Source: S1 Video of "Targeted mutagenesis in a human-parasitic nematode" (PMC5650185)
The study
The authors inject CRISPR-Cas9 components against the muscle gene unc-22 (twitchin) into the gonads of free-living adult females, then examine their progeny as infective third-stage larvae (iL3s), testing movement and genotype against non-injected wild-type controls.

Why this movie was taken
It is the wild-type control for the swimming assay. One untreated wild-type iL3 (label at top left) was placed in a 2–3 µL drop of water on an agar chemotaxis plate and filmed through a stereomicroscope with a digital camera. Single panel, greyscale, no fluorescent marker. The thin line drawn over the image is probably the track of the worm's centroid, marked by hand frame by frame in ImageJ; it is an overlay, not a structure. Assay recordings are stated to last 10 s; no clock is printed, and the playback speed of this file is not stated. Scale bar 200 µm (bottom right).

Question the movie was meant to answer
How does a wild-type infective larva move in a water drop, and what path does it take over the recording?

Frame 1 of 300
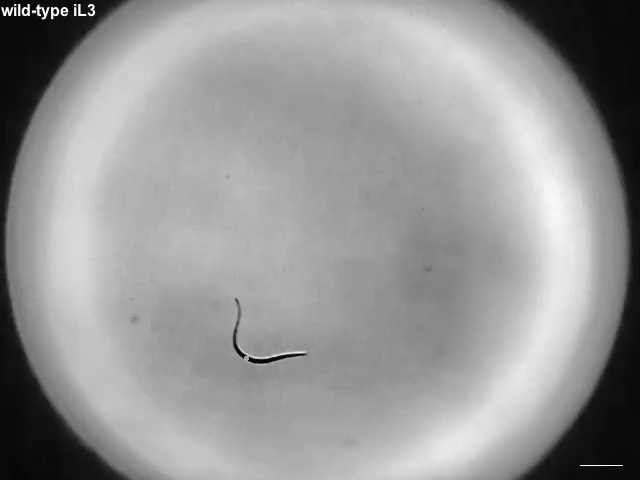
The animal is a single infective third-stage larva, the developmentally arrested, non-feeding stage that seeks a host and penetrates skin, so moving well is central to its life. In nematodes generally, longitudinal body-wall muscles lie in dorsal and ventral bands under a flexible cuticle, over a pressurised body cavity. Motor neurons excite one side while the opposite side relaxes, and passing this alternation along the body makes a travelling wave that pushes against the water.

Twitchin, the unc-22 product, is a giant sarcomeric protein that regulates muscle contraction and relaxation; in *C. elegans*, losing it leaves muscle twitching and coordination poor. This untreated larva has intact twitchin and sets the baseline against which unc-22-targeted larvae will be judged.

At this moment the larva, slender and roughly 600 µm long, holds one deep bend near mid-body, with a slight opposite curve toward its thinner end. Muscle on the inner side of the bend is probably shortened and the outer side stretched, as expected partway through a swimming stroke. A single posture cannot prove that it is swimming, and I cannot yet tell head from tail. The track starts from a point on the body near its middle, about 80 µm from the geometric centre of the bent larva, so it will include mid-body sway; no path is recorded yet.

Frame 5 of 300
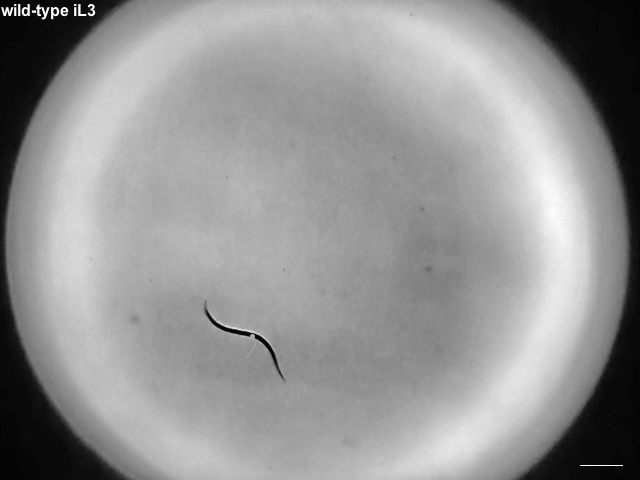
The larva is swimming: it passes alternating bends along its body, and the deep mid-body bend of the first note has given way to an S-shape with two opposing curves. That bend appears to move toward the lower-right end while an opposite bend forms nearer the other end. This second bend then moves back in turn, and a new curve of the original sense forms ahead of it. Dorsal and ventral muscle are therefore probably taking turns shortening and relaxing, with the switch relayed from segment to segment.

In nematodes, waves running from head to tail drive forward swimming, so the upper-left end is probably the head, though large jumps in posture leave this provisional. The end I called thinner earlier is no longer clearly so, probably because of blur or focus. The tracked point has moved roughly 100 µm, mostly sideways to the body, so one stroke cannot separate sway from progress. The final unchanged posture probably reflects repeated frames, not a pause.

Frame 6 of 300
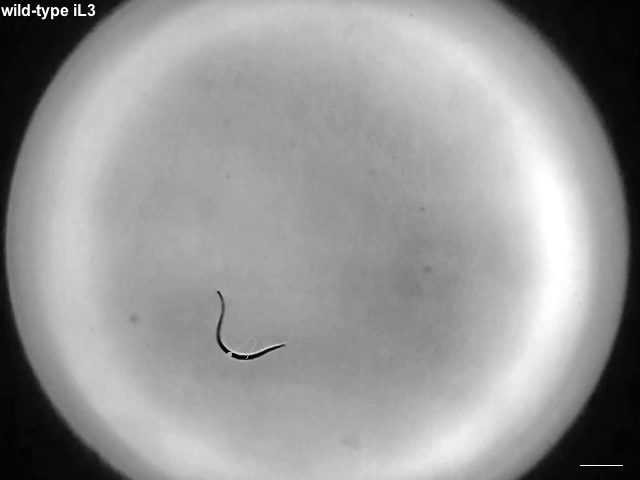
The larva carries its swimming wave further along the body, finishing roughly one full bending cycle. The curve that lay near its upper-left end is now a deep bend at mid-body, the opposite bend has left the lower-right end, and a shallow new opposite curve has appeared near the upper-left tip. Muscle on the inner side of the deep bend is probably at strong contraction, while the other side is starting to contract nearer the upper-left end.

This sequence strengthens the reading of that end as the head. The large change in a single step, after repeated frames, suggests that intermediate postures are missing, so I would not derive a beat rate.

The tracked point has swung back across the body, ending about 90 µm to the left of its start. Much of the earlier displacement was therefore stroke-related sway. The remaining shift could be forward progress, but one cycle is too short to establish it.

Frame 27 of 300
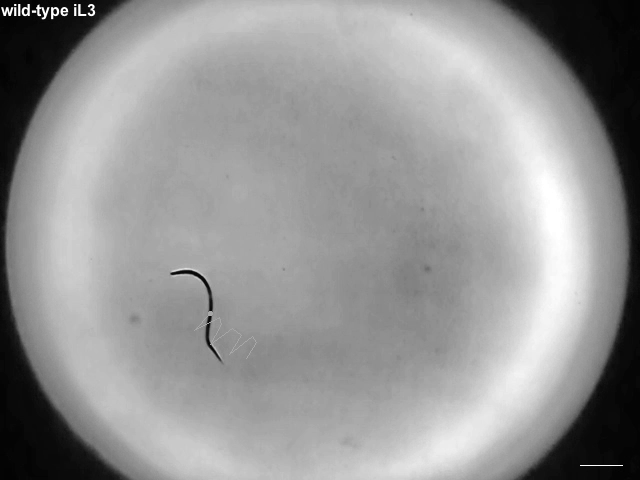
The larva is now clearly swimming forward, as successive bends form near the upper-left end and travel to the other end over about two more bending cycles. The deep mid-body curve of the last note moves back into the rear half as an opposite bend arises ahead of it; that bend then moves back in turn, and the same set of postures recurs. Direction of travel matches, since the body advances with the upper-left end leading. That end is therefore very probably the head.

The body as a whole advances about 80–95 µm per cycle, roughly a seventh of its length, and its centre follows a nearly straight course. The zigzag track therefore mostly records the mid-body being thrown from side to side with each stroke. The wave slips considerably in water but still propels the larva, probably because a slender body meets more drag sideways than lengthwise.

Such repeatable, alternating bends suggest that dorsal and ventral muscle contract and relax in turn, as expected with intact twitchin, though the movie does not test the protein directly.

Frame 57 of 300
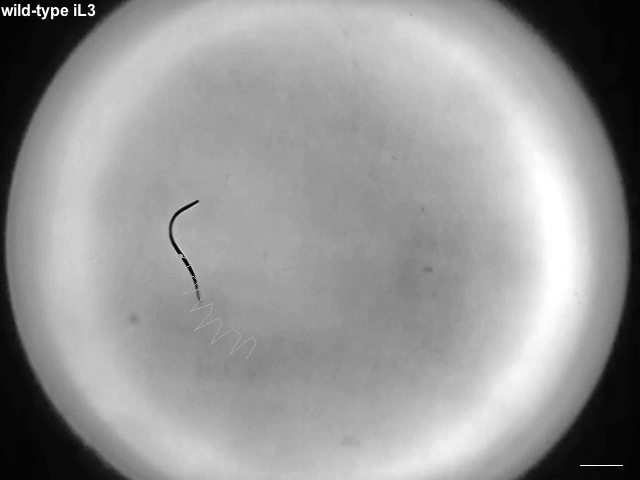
The larva keeps swimming forward but gradually turns. It repeats the same bending cycle about three and a half times while its heading swings clockwise by roughly 25°, from obliquely across the drop to nearly straight up the field. The body still gains roughly 85–90 µm per cycle, so it changes course without pausing, reversing or losing propulsion.

Nematodes on their sides bend in the dorsoventral plane, so a turn like this usually comes from slightly stronger or longer bends on one side. Averaged over each cycle, the body goes from almost no net bend to about 30° toward the turning side, which fits biased motor drive. Flow or drag near the drop's surface or floor could also contribute. The round border looks like the edge of the microscope's field, so the drop's own margin cannot be seen and its influence cannot be judged.

Similar postures return about every nine frames, which suggests a steady rhythm. The leading end sweeps to both sides, and the trailing end tapers to a finer point, further supporting the head–tail assignment. Dorsal and ventral muscle are probably still alternating cleanly, with no visible sustained twitching.

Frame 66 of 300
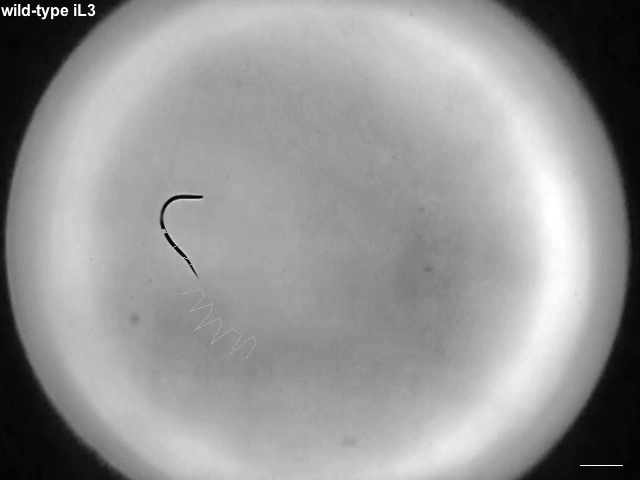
The larva completes roughly one more swimming cycle and keeps advancing toward its head end. A bend in the front half moves into the rear half while an opposite bend forms behind the head. That second bend then reaches mid-body, and a new bend of the first sense takes over in front. This is what dorsal and ventral muscle alternating along the body would produce.

The front now hooks more deeply toward the side the larva has been turning to. That fits the earlier idea of stronger bends on one side, but the body may simply be slightly later in its cycle, and its overall heading has barely changed. The tail tip and tracked point move forward by about 110–120 µm while the head tip gains only about 30 µm. The body's centre advances about 90 µm, so the tracked point alone overstates progress.

Only about three distinct postures span this cycle, each held for three frames, so the nine-frame rhythm is the movie's apparent rhythm and not a secure beat rate.

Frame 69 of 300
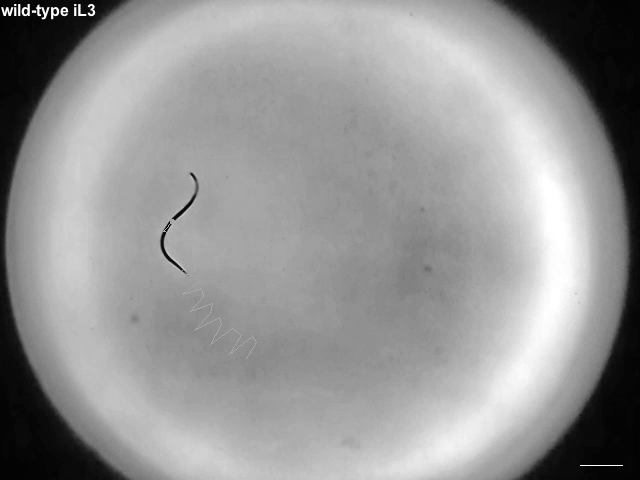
The larva passes its swimming wave further toward the tail. The deep bend that hooked its front in the last note now lies in the rear half, having travelled about a third of the body length, and an opposite bend has formed behind the head. Muscle is therefore probably shortening on one side in front and on the other side behind. In *C. elegans*, motor neurons sense the bending of the region ahead and help trigger bending behind it; a similar relay could operate here, but the movie cannot show it.

The head has swung out of its hook, which favours a phase of the stroke over a sustained turning contraction. The head tip moves about 120 µm, mostly forward, while the tail tip moves about 55 µm, mostly sideways. The small head gain in the last note was therefore largely due to comparing different phases, and does not mean that propulsion was weak.

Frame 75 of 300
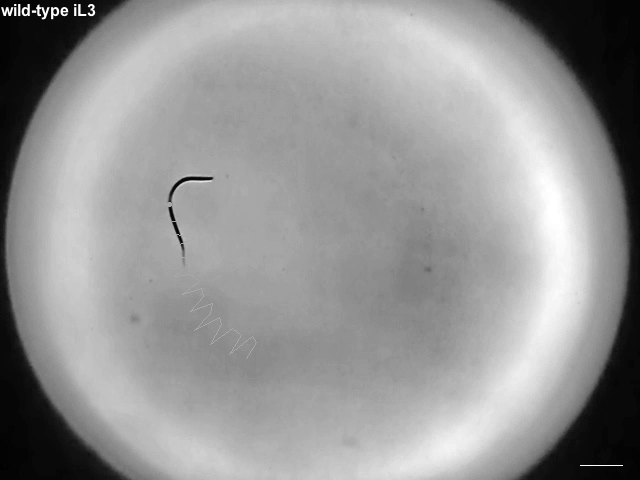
The larva completes about two-thirds of another swimming cycle, returning to the hooked front posture described two notes ago. The bend behind the head passes to mid-body, then flattens into a faint curve near the tail as a deep bend of the opposite sense fills the front. Dorsal and ventral muscle have therefore probably exchanged roles at the front while the earlier contraction finished toward the tail.

The hook's return, after the head swings to the other side, makes it very probably a regular stroke phase. The mid-body bend in between turns the body through about 100°, against 110° for this hook and about 140° for the previous one. The difference between sides is therefore small here, and different body regions are being compared.

The head tip sweeps nearly 190 µm across in the last step, and the tail swings widely too. The tracked point ends about 80 µm further on, but its stroke phase differs, so this is not a per-cycle gain. From hook to hook, the body's centre advances about 80 µm. The larva shows no reversal or visible twitching.

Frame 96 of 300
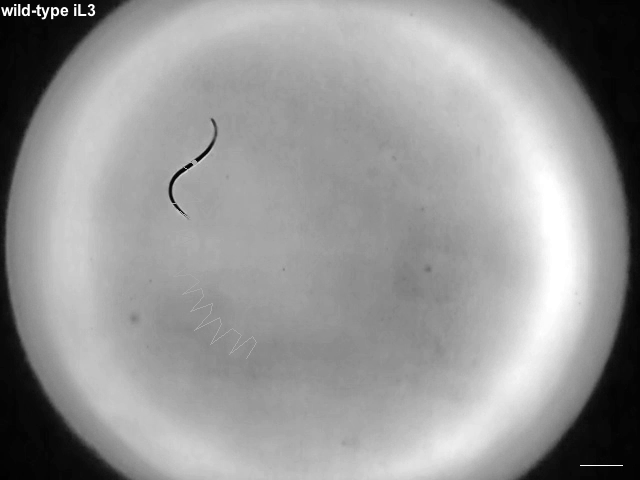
The larva keeps up a steady forward gait, completing about two more bending cycles and starting a third. The hooked front and the S-shape each recur nearly unchanged as the bends move tailward, and the body advances head first. Comparing like with like, the tracked point gains about 95–100 µm per cycle at the hook and 90–110 µm at the S-shape, and the body as a whole about 85–93 µm. Propulsion therefore matches the earlier cycles and shows no sign of flagging.

Its heading now shifts by only a few degrees per cycle, still clockwise, even though the deep hook keeps recurring. The hook therefore belongs to the regular stroke. The body's net bend toward the turning side, averaged over a cycle, falls to roughly 10–25°, so the bias behind the earlier turn has probably weakened.

The head tip is crisp in the hook but faint in the S-shape, probably because it slows at the end of each sweep and moves fastest between extremes, though tilting out of focus could look similar. Such repeatability fits regular contraction and relaxation on each side, with no visible twitching.

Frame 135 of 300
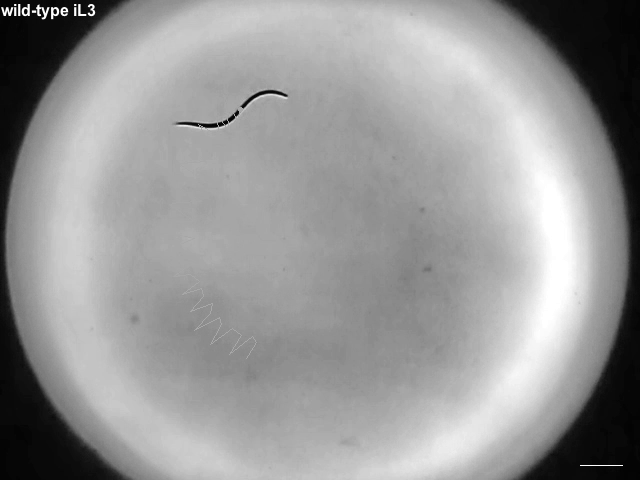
The larva keeps swimming headfirst and resumes its clockwise turn. Over roughly four and a half more bending cycles it changes from heading almost straight up the field to heading mainly across it. Matching S-shapes differ in heading by about 25° over two cycles. The body now gains about 75–80 µm per cycle, roughly a tenth less than before, so propulsion drops slightly as the turn resumes.

The bends concave toward the turning side become strikingly deep at mid-body, turning the body through up to about 165°, against about 90° for the opposite ones. Averaged over whole cycles the body is bent about 30–45° toward the turn. Longer or stronger muscle activation on that side is the likeliest explanation, although a curved path could itself shape the body. The drop's margin cannot be seen, so an effect of flow or surface curvature remains possible.

My earlier link between a faint head and fast sweeping now looks weaker: the head is crisp in the latest S-shape but faint in the earlier ones, so tilting out of the focal plane is at least as likely. The larva shows no reversal, pause or visible twitching.

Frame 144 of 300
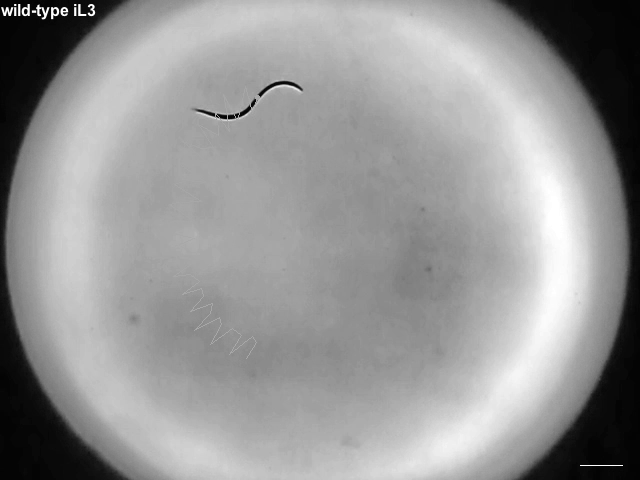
The larva completes about one more forward swimming cycle, returning to nearly the same S-shape slightly further across the drop. The bend behind the head, concave toward the turning side, passes to the middle and rear of the body. An opposite bend then fills the front half and moves tailward in turn, while a new bend of the first sense forms behind the head. Dorsal and ventral muscle have therefore probably exchanged roles and back again along the body.

Between the matching S-shapes the body's centre gains about 85 µm, and the body axis rotates only about 3–4° clockwise. The bend toward the turning side is again clearly deeper than its opposite, about 130° against 85° near mid-body, so uneven bending remains a plausible cause of the turn, though the two are caught at slightly different body regions.

The tail fades in one posture and the head in the next, which fits either tilting out of focus or fast tip sweeps. The larva shows no visible pause or twitching.

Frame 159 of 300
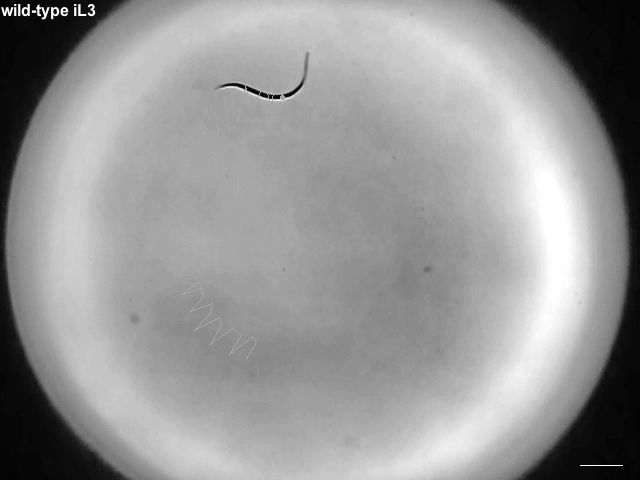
The larva swims headfirst through nearly two more cycles, but its clockwise turn stalls. The bend concave toward the former turning side passes from the front into the rear half, and an opposite bend replaces it behind the head, twice over. Matching postures one cycle apart differ in heading by only a few degrees, and any shift is slightly anticlockwise.

The larva ends in a deep front hook toward the opposite side, its head almost at right angles to the midbody, while only a shallow bend remains near the tail. Muscle on that side is therefore probably strongly shortened in front. The opposite-side bend has deepened from about 80° to just over 105° in one cycle, while the bend toward the former turn has become shallower than before. A smaller imbalance as the turn stalls supports the uneven-bending idea, without proving that it steers the larva.

Propulsion continues, with the body gaining roughly 70–80 µm per cycle, close to the preceding cycles. The larva shows no reversal or visible twitching.

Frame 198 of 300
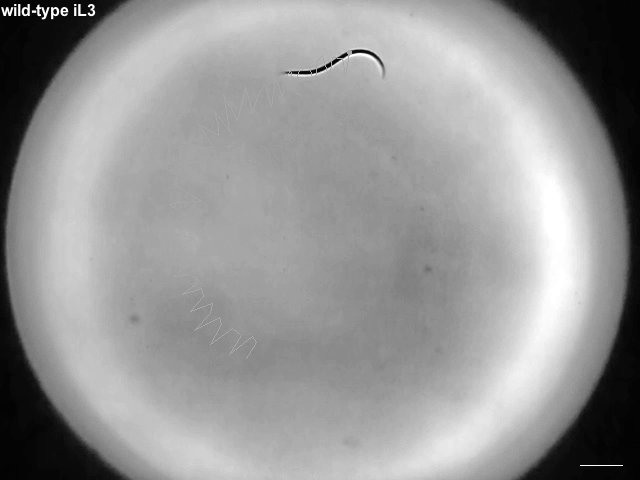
The larva swims headfirst through about four more cycles, and its clockwise turn resumes after the stall. In the first two cycles the front hook recurs at almost the same heading. Across the next two, however, matching S-shapes rotate by roughly 15–20°, leaving the body straight across the drop.

Bends concave toward the turning side stay deep, while the opposite bend in the rear half grows shallower from one S-shape to the next. Averaged over a cycle, the body has almost no net bend during the stall, then about 30° toward the turning side as the turn resumes. Because this average covers all stroke phases, it supports stronger or longer shortening of muscle on the turning side better than single postures do. It still cannot show whether bending causes the turn or partly follows the curved path. The drop's own margin is not visible, so guidance by flow or its curved surface cannot be judged.

The body gains a steady 70–80 µm per cycle, so there is no sign of fatigue. The larva's postures recur closely, with no reversal or visible twitching, as expected with intact twitchin.

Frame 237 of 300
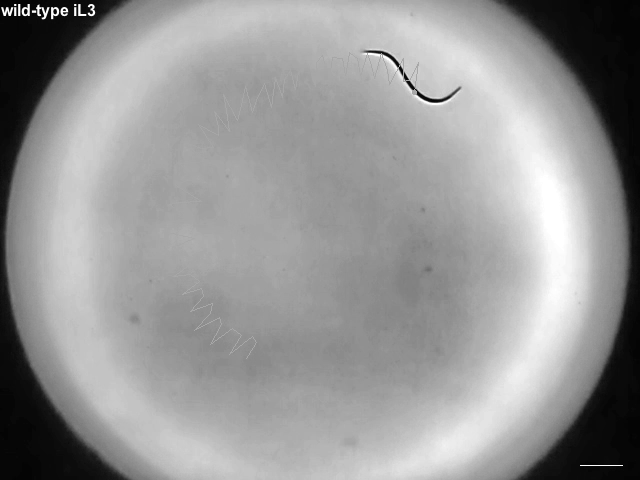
The larva swims headfirst through about four and a half more cycles, and its clockwise turn continues, now carrying it obliquely back down the field. A deep front hook toward the turning side recurs in every cycle, and opposite bends replace it and pass tailward in between, so dorsal and ventral muscle are probably still alternating regularly. The body gains about 75–80 µm per cycle, the same as in the previous interval, so the turn brings no further loss of propulsion.

Bends away from the turning side are also deep, about 90° at mid-body and just over 100° behind the head at the end. Turning-side bends are deeper still, reaching about 130° at mid-body, and averaged over whole cycles the body stays bent about 25–40° toward the turn. This keeps stronger or longer shortening on that side as the likeliest contributor. The path has become a smooth arc, but the drop's margin is not visible, so guidance by flow or by its curved surface is unproven. The larva shows no reversal, pause or visible twitching.

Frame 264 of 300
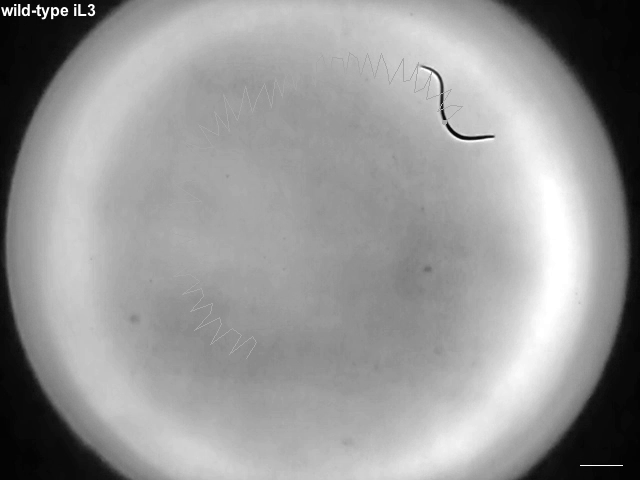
The larva swims headfirst through about three more cycles and keeps turning clockwise. Matching S-shapes rotate by roughly 20–25° in total, so it now heads diagonally down the field.

Between these S-shapes, the front half bends the other way, toward the turning side. That bend deepens with each recurrence, from about 70° to about 120°, until the head curls into a hook, while the bend away from the turn changes little. Muscle on the turning side near the head is therefore probably shortening more strongly or for longer, which supports uneven bending, although slightly later sampled phases could also deepen the hook. Flow or confinement by the drop's curved surface remains possible, but the drop's margin is not visible.

The tracked point gains only about 60–75 µm per cycle, yet the body's centre still gains nearly 80 µm, as in the preceding cycles. The low values therefore come from where the mark sits on the bent body, not from slowing. The wave remains regular, with no visible twitching or reversal.

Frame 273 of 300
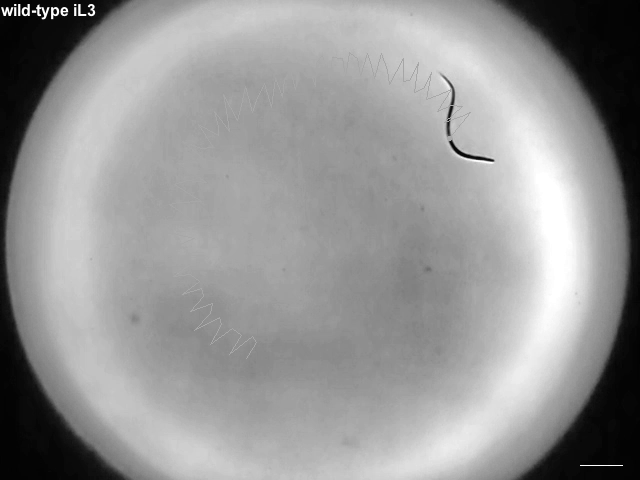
The larva completes about one more headfirst swimming cycle and keeps turning clockwise, now heading more steeply down the field. A bend toward the turning side starts in the front half and becomes very deep as it passes through mid-body, curling the rear half round, while an opposite bend begins behind the head. That opposite bend then fills the front as the first leaves near the tail, so dorsal and ventral muscle have probably exchanged roles.

The turning-side bend curves the body through about 150°, against roughly a right angle for its opposite. That adds support for longer or stronger contraction on that side, although they peak at different body regions. The body axis rotates by roughly 10–15°, imprecisely because the later posture is slightly further through its stroke.

The tracked point and the body's centre both gain about 80 µm, so propulsion is unchanged. The larva shows no reversal or visible twitching.

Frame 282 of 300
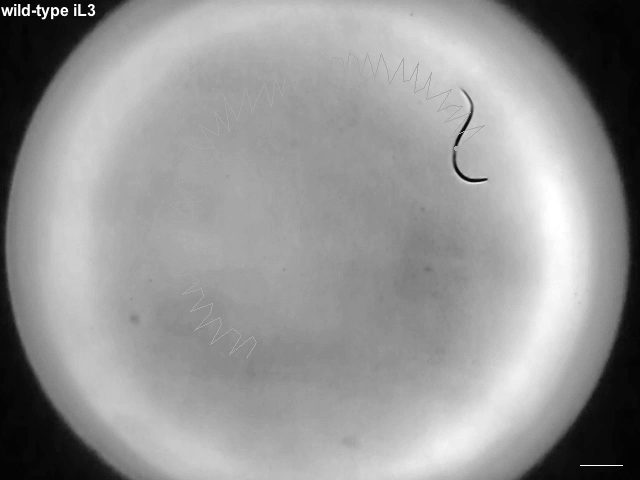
The larva completes about one more headfirst swimming cycle and turns clockwise by about another 15°, now heading steeply down the field. A turning-side bend forms behind the head, then curls the middle and rear body into a near U-shape, while an opposite bend starts at the head and fills the front half. Dorsal and ventral muscle have therefore probably exchanged roles twice, with the wave running tailward as before.

Both bends are deeper than in the last cycle, about 170° toward the turn and about 120° away from it, so the difference between sides persists at about 50°. Biased contraction therefore remains likely, though the two are again compared at different body regions.

The tracked point gains only about 55 µm, but the body's centre gains about 80 µm, the head tip about 95 µm and the tail tip about 120 µm. The low gain belongs to the marked point and does not mean weaker propulsion. The larva shows no reversal or visible twitching.

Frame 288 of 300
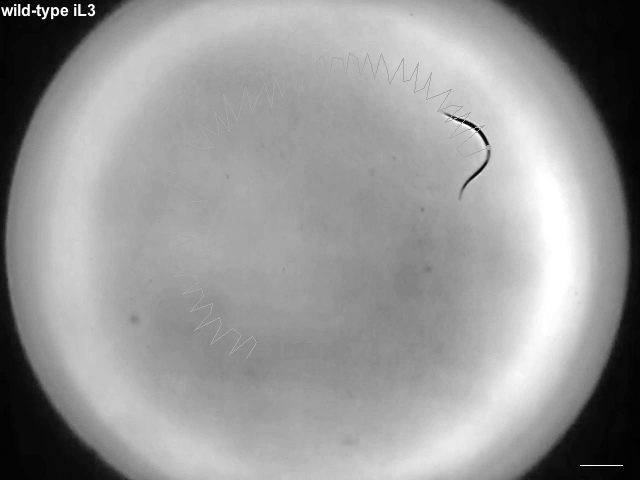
The larva carries its swimming wave through about two-thirds of another cycle, still moving headfirst. The deep front bend away from the turning side moves into the rear half and flattens, while a turning-side bend grows behind the head. That bend then takes over mid-body as a small opposite curve starts near the head tip, so dorsal and ventral muscle have probably exchanged roles along the front and middle body.

The turning-side bend and the earlier front bend each curve the body through roughly 115–120°. The turning-side bend is thus much shallower than in the last cycle and the imbalance is small here, although the bends sit in different regions and postures between them are missing. With no matching end posture, I cannot tell how far the heading turned.

The tracked point's displacement is mostly sideways. Its two latest outward swings lie about 100 µm apart, but the body's centre advances only about 65 µm between them, so neither the earlier 55 µm nor this 100 µm measures propulsion. The larva shows no reversal or visible twitching.

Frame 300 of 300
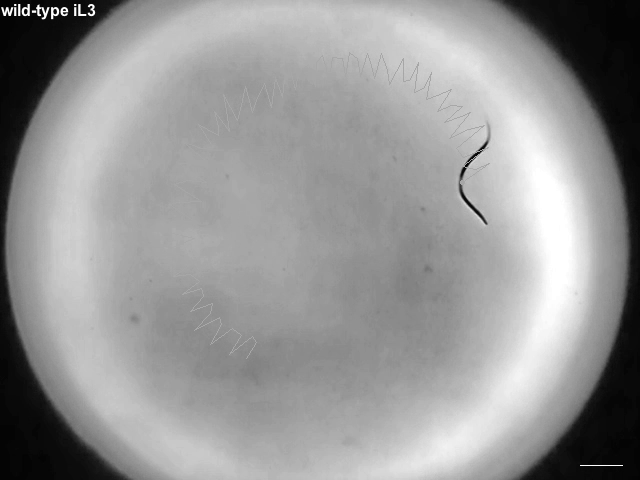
The larva is still swimming headfirst as the recording ends, completing one full cycle and about 40% of another. A bend away from the turning side replaces the turning-side bend at mid-body, the reverse exchange follows, and an opposite bend holds mid-body again in the last posture. Dorsal and ventral muscle have therefore probably kept alternating right to the end. Between matching postures the body's centre gains nearly 80 µm, the same as through most of the turn. The heading turns clockwise by about 3° in one matched pair and 11° in the other, so the turn may be easing but has not stopped.

Over the whole movie, the larva traces a broad clockwise arc, about 2.8 mm long with sway removed and about 0.7 mm in radius, ending about 1.3 mm from its start. It shows no visible reversal, sustained pause or twitching. Averaged over whole cycles, its body is bent toward the turning side, more so where it turns faster. Biased bending is therefore the better supported cause of the curve, while guidance by the drop cannot be judged because its margin is not visible. This regular gait fits intact twitchin, but only comparison with unc-22-targeted larvae can test twitchin's role.

